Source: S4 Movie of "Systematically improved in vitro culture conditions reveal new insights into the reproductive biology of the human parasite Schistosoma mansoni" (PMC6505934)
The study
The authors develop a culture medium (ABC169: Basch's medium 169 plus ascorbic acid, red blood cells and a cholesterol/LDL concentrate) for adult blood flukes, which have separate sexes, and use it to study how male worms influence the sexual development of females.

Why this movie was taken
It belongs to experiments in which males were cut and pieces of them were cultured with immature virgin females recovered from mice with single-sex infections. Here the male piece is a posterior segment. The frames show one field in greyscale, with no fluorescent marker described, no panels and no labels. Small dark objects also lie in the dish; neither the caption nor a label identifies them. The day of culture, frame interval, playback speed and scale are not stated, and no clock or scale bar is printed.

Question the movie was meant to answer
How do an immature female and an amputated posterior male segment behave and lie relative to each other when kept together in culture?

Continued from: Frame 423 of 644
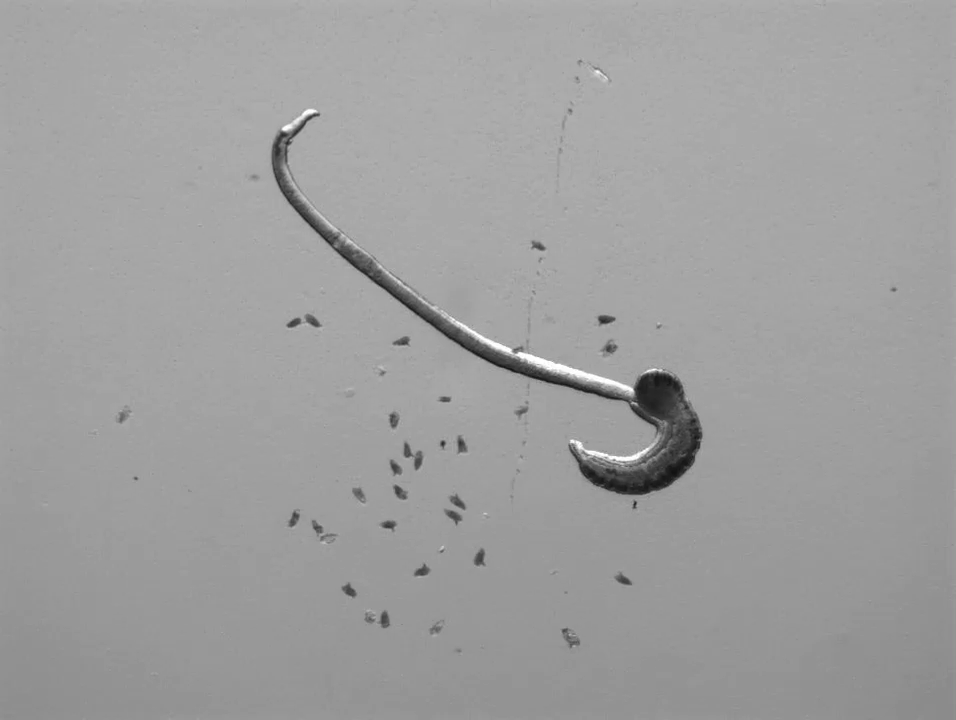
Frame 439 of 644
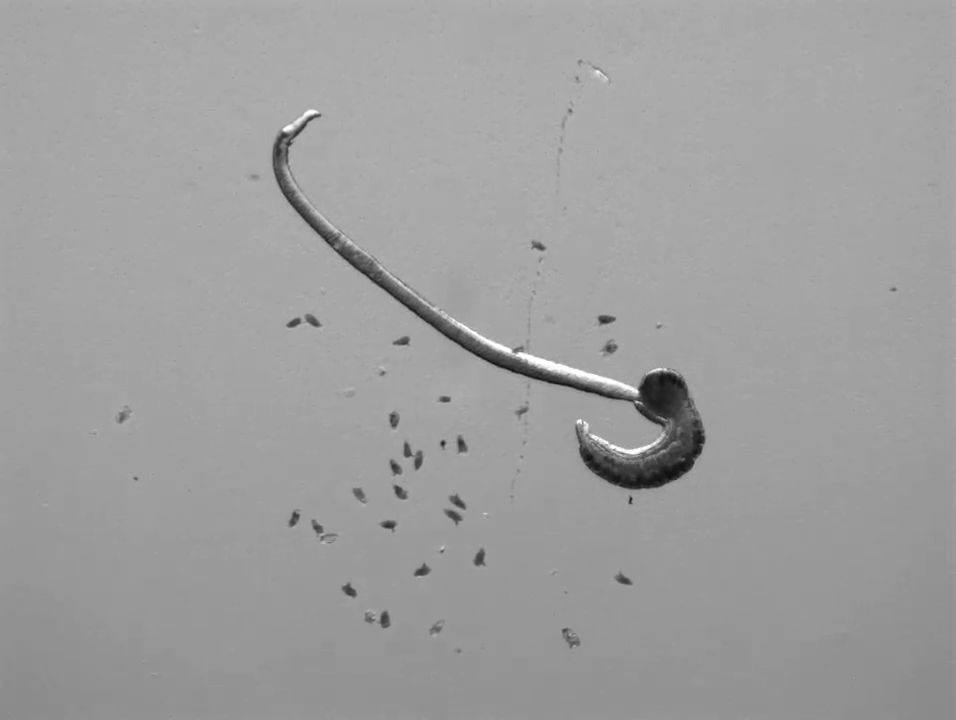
The male segment's sustained contraction now brings its hindmost part into the curl. The tail rises steadily and turns in until its tip, a narrow finger, points at the female's free body, and the gap to her shrinks by almost half. The underside lifts and the hollow of the hook deepens, so concave-side longitudinal muscle is probably still shortening, most strongly toward the tail. In intact males, ventral curling is part of how the female is clasped. Here the tail bends toward her without touching or wrapping her, so this could equally be a spontaneous flexion.

The kink behind the rounded blunt end has become a waist that narrows and starts to shift tailward, while the segment's midline lengthens slightly. Circular muscle tightening there would explain both, so a second ring of contraction is probably setting off from the cut end, as one seems to have done earlier.

The blunt end drifts slightly outward. The female's held end follows, and her head end shifts less in the same direction, as expected if she is being towed. No more of her visibly enters the canal.

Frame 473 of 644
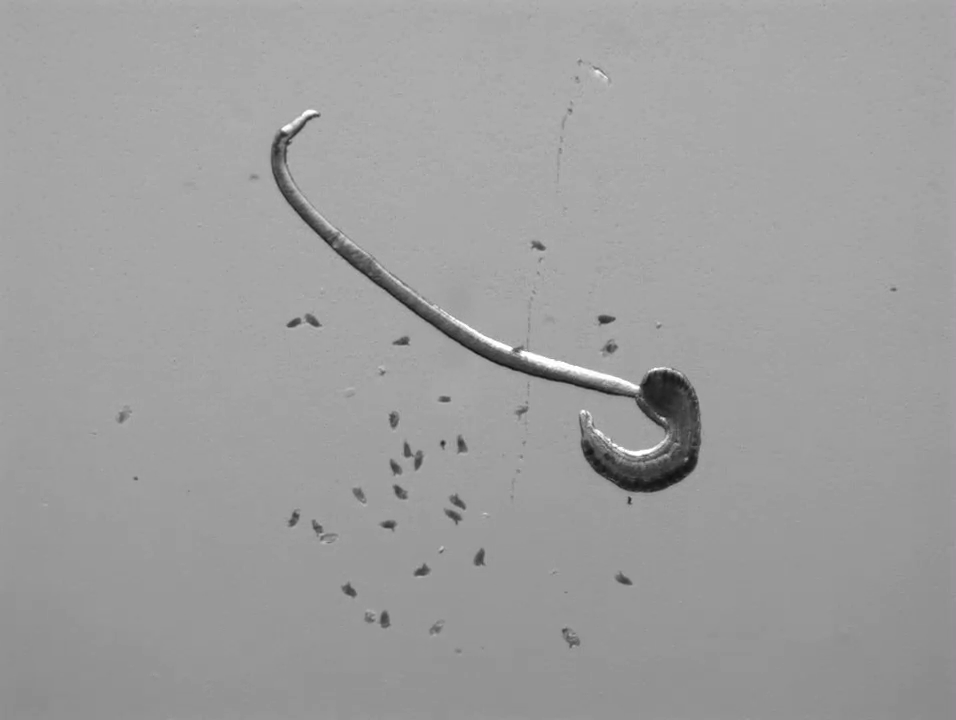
The male segment's long curl reaches its limit and starts to ease, while the waist behind its blunt end travels tailward. The tail rises toward the female over roughly the first half of the interval, holds just short of her, then sinks slightly at the end without having touched or wrapped her. Meanwhile the outer kink smooths and the knob merges with the body behind it, because the narrowing has moved on and deepened, not because it has let go: the waist shifts from about a fifth to almost a third of the way along, and the segment lengthens by about 6%. In schistosome larvae, circular-muscle constriction is described as what drives elongation (PMC3894222), and a ring of it moving down the segment would explain both changes here. A curl that stops short of her fits spontaneous flexion better than a clasping attempt.

The female's neck stays lodged and shifts a little with the reshaping blunt end, while her head end edges very slightly outward. The earlier tow has therefore ended, perhaps giving way to a faint push, with no further visible entry into the canal. The egg-like bodies stay put, and no new ones appear.

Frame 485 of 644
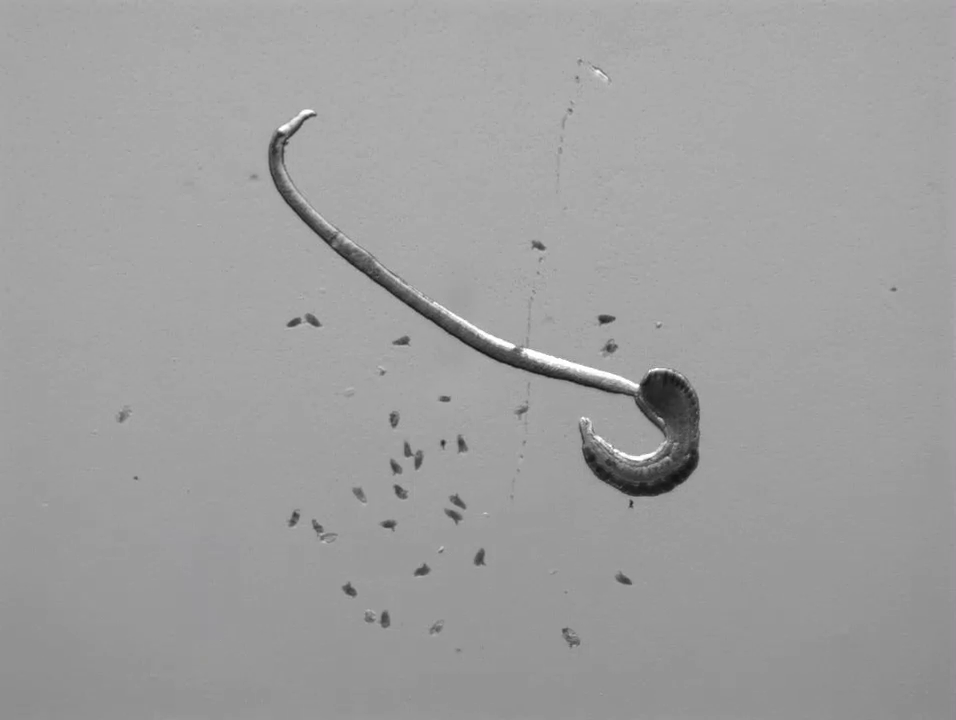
The male segment's curl is now slowly letting go in the tail, the region that stayed flexed longest, while the waist farther forward holds. The tail tip sinks steadily away from the female, the underside sags a little further, and the inner fold between blunt end and bend runs longer and smoother. Lengthening of the concave-side longitudinal muscle would explain this, perhaps with elastic recoil. The waist stays just under a third of the way along and as narrow as before, so circular muscle there probably keeps its tone as the bend opens. The two muscle layers therefore seem to act independently, and the tail withdraws without having touched her.

The blunt end leans slightly toward the female, and her head end moves outward while her midbody edges over the dark spot, which stays put. The faint push suspected earlier is therefore more likely, though weak movement of her own could add to it. Her neck remains lodged, with no further visible entry into the canal.

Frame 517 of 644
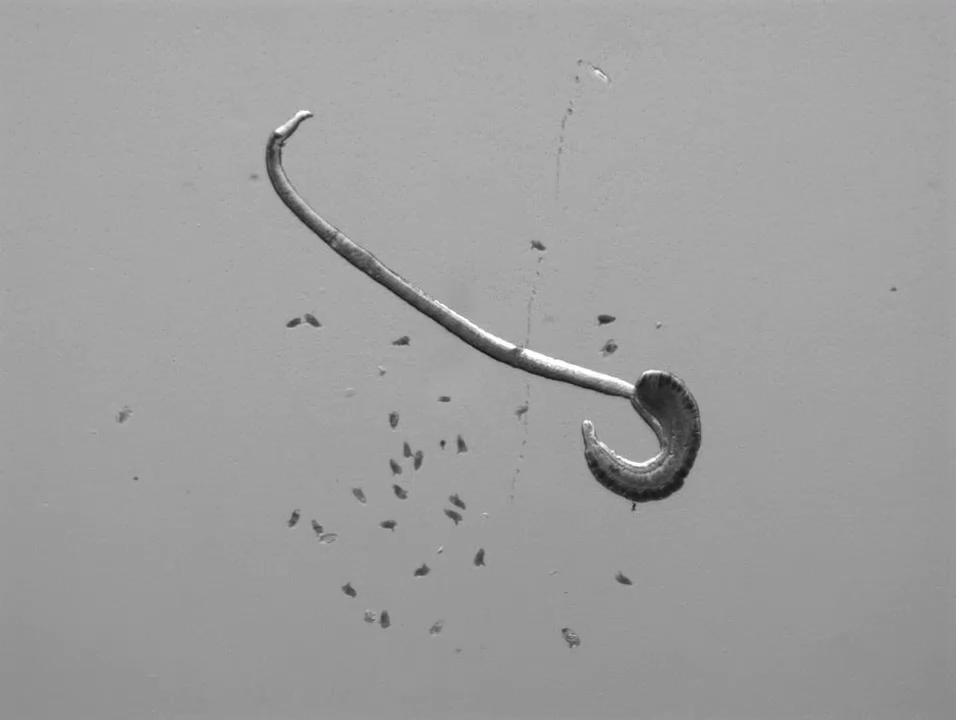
The male segment's hook keeps sagging without a new curl, while the waist resumes its slow travel toward the tail. The narrowing moves from just under a third to about two fifths of the way along, and the dark, broad front lengthens behind it, so the stretch from blunt end to bend becomes a more even arc. A travelling ring of circular-muscle contraction explains this better than general relaxation, although longitudinal muscle on the concave side is probably still lengthening too. The tail tip barely drops but draws slightly toward the bend and narrows into a clearer finger, so circular muscle may be tightening there as well.

The blunt end leans further toward the female, and her held end and head end both shift slightly outward along her length. This fits the faint push suspected earlier, passed along a body that mostly stays straight, although weak movement of her own is not excluded. Her neck stays lodged without more of her visibly entering the canal.

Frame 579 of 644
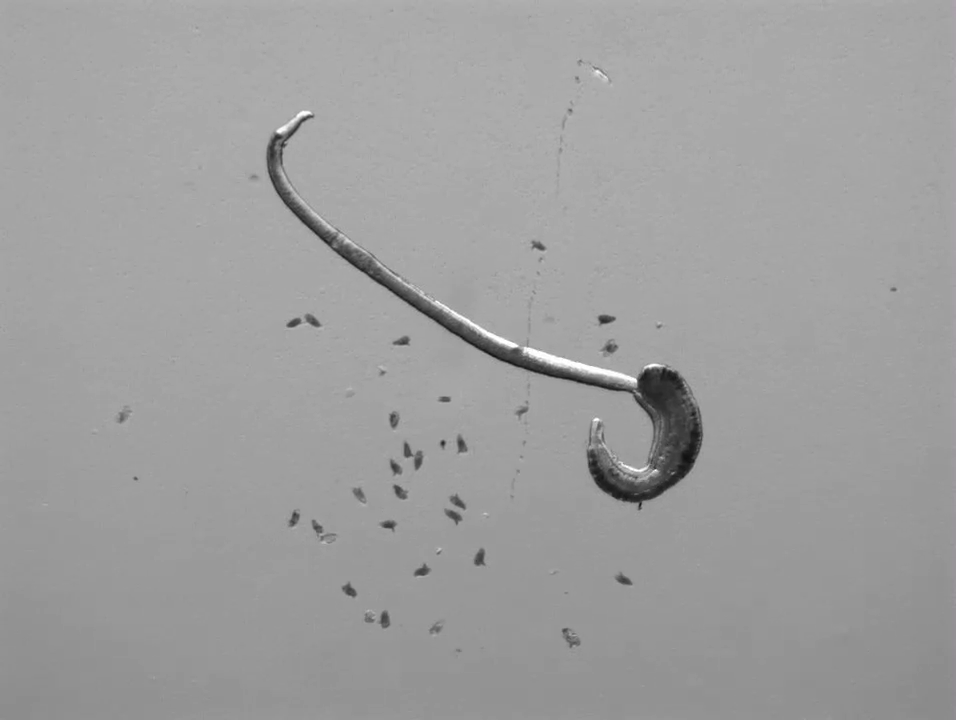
The male segment folds its hook into a narrower U as the travelling waist reaches the bend. An indentation sharpens along the outer margin between blunt end and bend, with a crease across the body, and then passes on tailward: the waist moves from about two fifths to half of the way along and narrows further. The stretch it leaves behind straightens and lengthens, while the tail draws in beside it with little net rise. A ring of circular-muscle contraction moving through the bend, with longitudinal muscle shortening on the concave side there, would explain this order. The fine parallel lines along the inner side become clearer, perhaps the canal lips coming into profile as the body straightens or rolls.

The lengthening carries the blunt end sideways past the female's line. Her held end follows, her midbody lifts slightly beside the dark spot, and her head end edges toward the segment. The earlier push has thus given way to a mild tow, and her attachment survives it with no further visible entry into the canal. The tail closes toward the segment's own body, not around her, so this again looks like spontaneous movement.

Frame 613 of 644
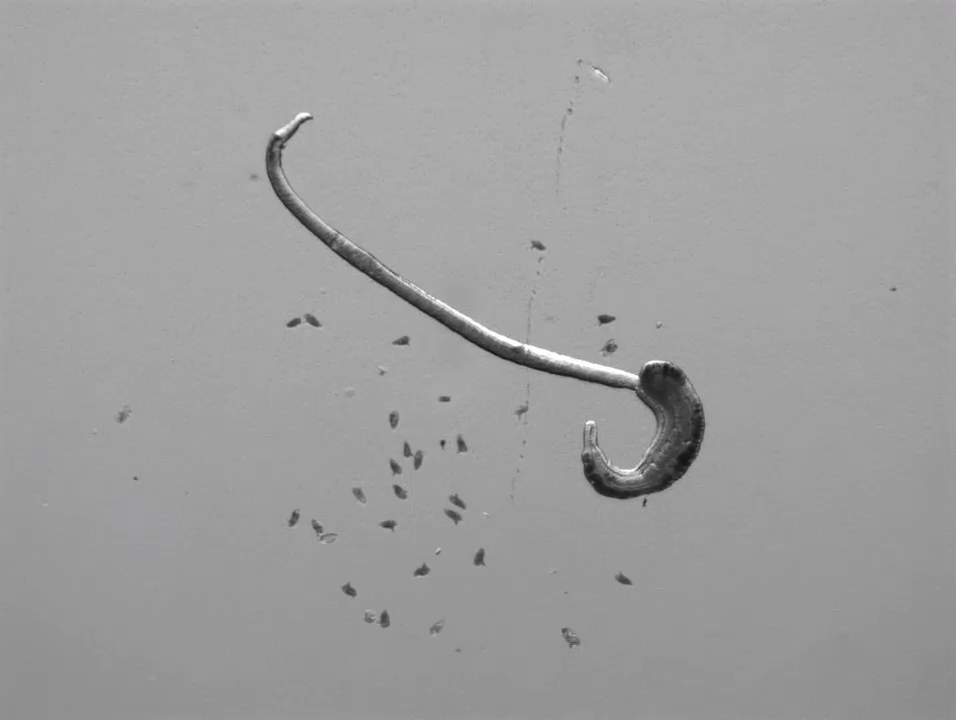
The male segment's contraction wave moves on through the bend into the hind part, and the narrow U opens into a rounder curve. The waist shifts from about half to almost two thirds of the way along and is now clearly the thinnest part of the segment apart from its tail, while the underside there lifts and the front behind it lengthens. The whole piece grows slightly longer as it narrows, as expected if circular muscle is squeezing it out lengthwise. The tail moves away from the segment's own body and sinks only slightly, and its tip stays a slender finger. This fits a locomotory, peristalsis-like movement better than a clasp being built around the female.

Her held end follows the blunt end sideways and her neck stays lodged, while the rest of her barely shifts, so the contact again moves with the segment without visibly drawing her into the canal.

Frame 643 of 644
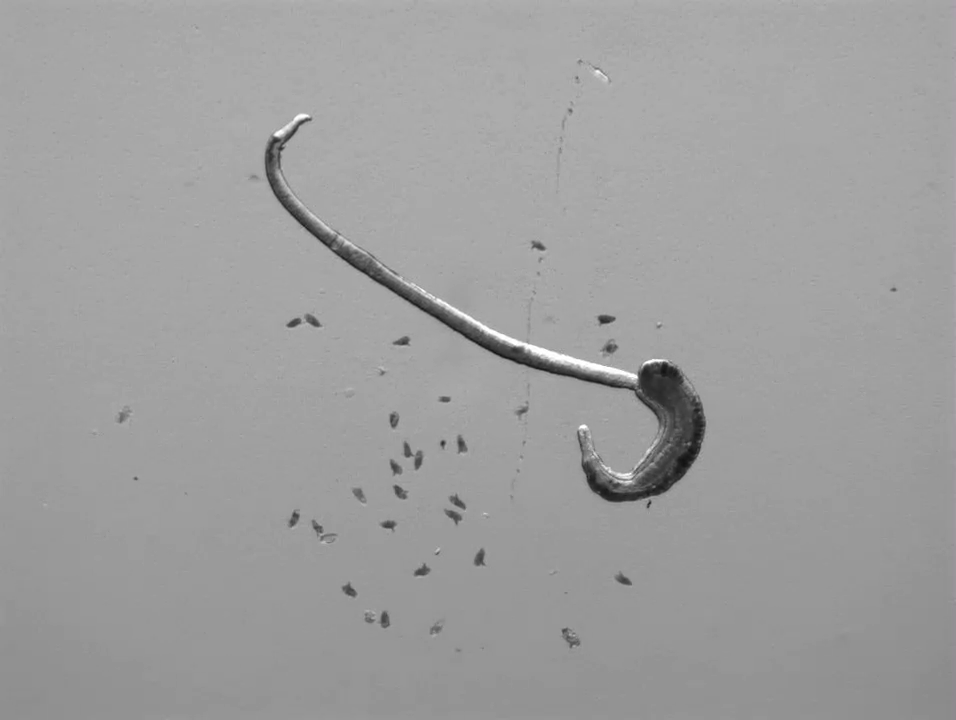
The male segment continues to open its hook, more slowly than before, and ends the movie still active. The waist now holds about two thirds of the way along, and the segment reaches its greatest length, about a fifth longer than at frame 393, most of it gained in the part the wave has already passed. The tail swings a little outward and sinks over roughly the first half, holds, then lifts slightly at the end, perhaps starting another flexion. Its finger-like tip is longer now, and the step at its base smooths into a taper, so elongation has probably reached the tail as well.

The female hardly moves, and her neck remains lodged at the blunt end. Across the movie the segment squeezes and flexes yet keeps this contact, but it never visibly wraps her or draws more of her in; active grip remains unproven. In earlier work, sections of males could clasp females and stimulated yolk-gland development only in the part of her inside the canal, and sperm transfer was not needed for maturation (PMC3283563). If the spined bodies are her eggs, such local contact might have sufficed, but none is laid on camera.

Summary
In schistosomes, the male holds the female in a ventral groove, the gynecophoral canal, and sustained pairing drives her sexual maturation. Here a male piece presumably lacking head ganglia and testes stays muscularly active, so its remaining nerve cords, or the muscle itself, can drive movement. Two kinds of movement overlap. The piece bends: it curls by about frame 57, partly uncurls over 57–97, flexes gently, opens toward 331–393, makes its longest curl from 393 to about 465, then eases. It also squeezes itself in slow, peristalsis-like waves. A waist forms behind the cut end and travels tailward, first over about 57–145 before fading, then from about 430 to the end, when it passes from about a fifth to two thirds of the way along. During the second wave the piece lengthens by about a fifth, as expected if circular muscle squeezes it out lengthwise; rolling of the body could account for part of the narrowing.

The female stays lodged at the blunt end throughout. She is mostly pushed and towed by the segment, although weak contractions of her own remain possible. Her exposed length varies by only about 4%, and no new egg-like bodies appear. With no clock, only frame numbers can be given.

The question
The movie answers this partly. The partners remain attached: the female's hind end enters the segment's blunt, presumably cut, end beside a fold that looks like a canal lip, while most of her body, including her head, lies free. This arrangement survives opening (frames 257–331), strong curling (393–465) and a travelling contraction (430–643), and she moves with the segment. The tail approaches her free body but never wraps it.

The movie does not show whether the hold is active clasping or entrapment, how the association formed, or whether she matured. It also does not show how much of her lies hidden: the lines along the concave side could be canal lips or her own body.

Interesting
1. The pair keeps natural polarity. The female's free end has a narrow forebody with a ventral-sucker-like projection at its base, so her head projects from the segment's anterior side, as in intact pairs. Confidence is high for this pair; whether a posterior segment imposes polarity needs orientation scored across many pairs. The enclosed end is her hind body, where much of the yolk gland lies. In earlier work, male sections stimulated yolk-gland development only in the part of her inside the canal (PMC3283563), so staining the vitellaria along her length would test whether local contact acts here.

2. A headless piece can apparently propagate contraction from its cut end toward its tail, which suggests that peristalsis does not require the cerebral ganglia. Confidence is moderate; nerve blockers, and marks on the body surface to exclude rolling, would test it. The slender finger at the tail could be taken for the female's hind tip emerging from the canal. However, it lengthens as the segment lengthens, while her exposed body neither stretches nor slides in, so it is more likely the male's own tail. Labelling the female before pairing would decide.

3. About two dozen egg-sized bodies, several with a lateral spine, lie mostly on one side of the pair. Confidence is high that most are eggs, low for their origin. Virgin females from single-sex infections do not normally lay (PMC3283563), so if these are hers, a testis-free segment may have supported egg production without sperm. Time-lapse from an egg-free dish, embryo checks and virgin-only controls would test this.

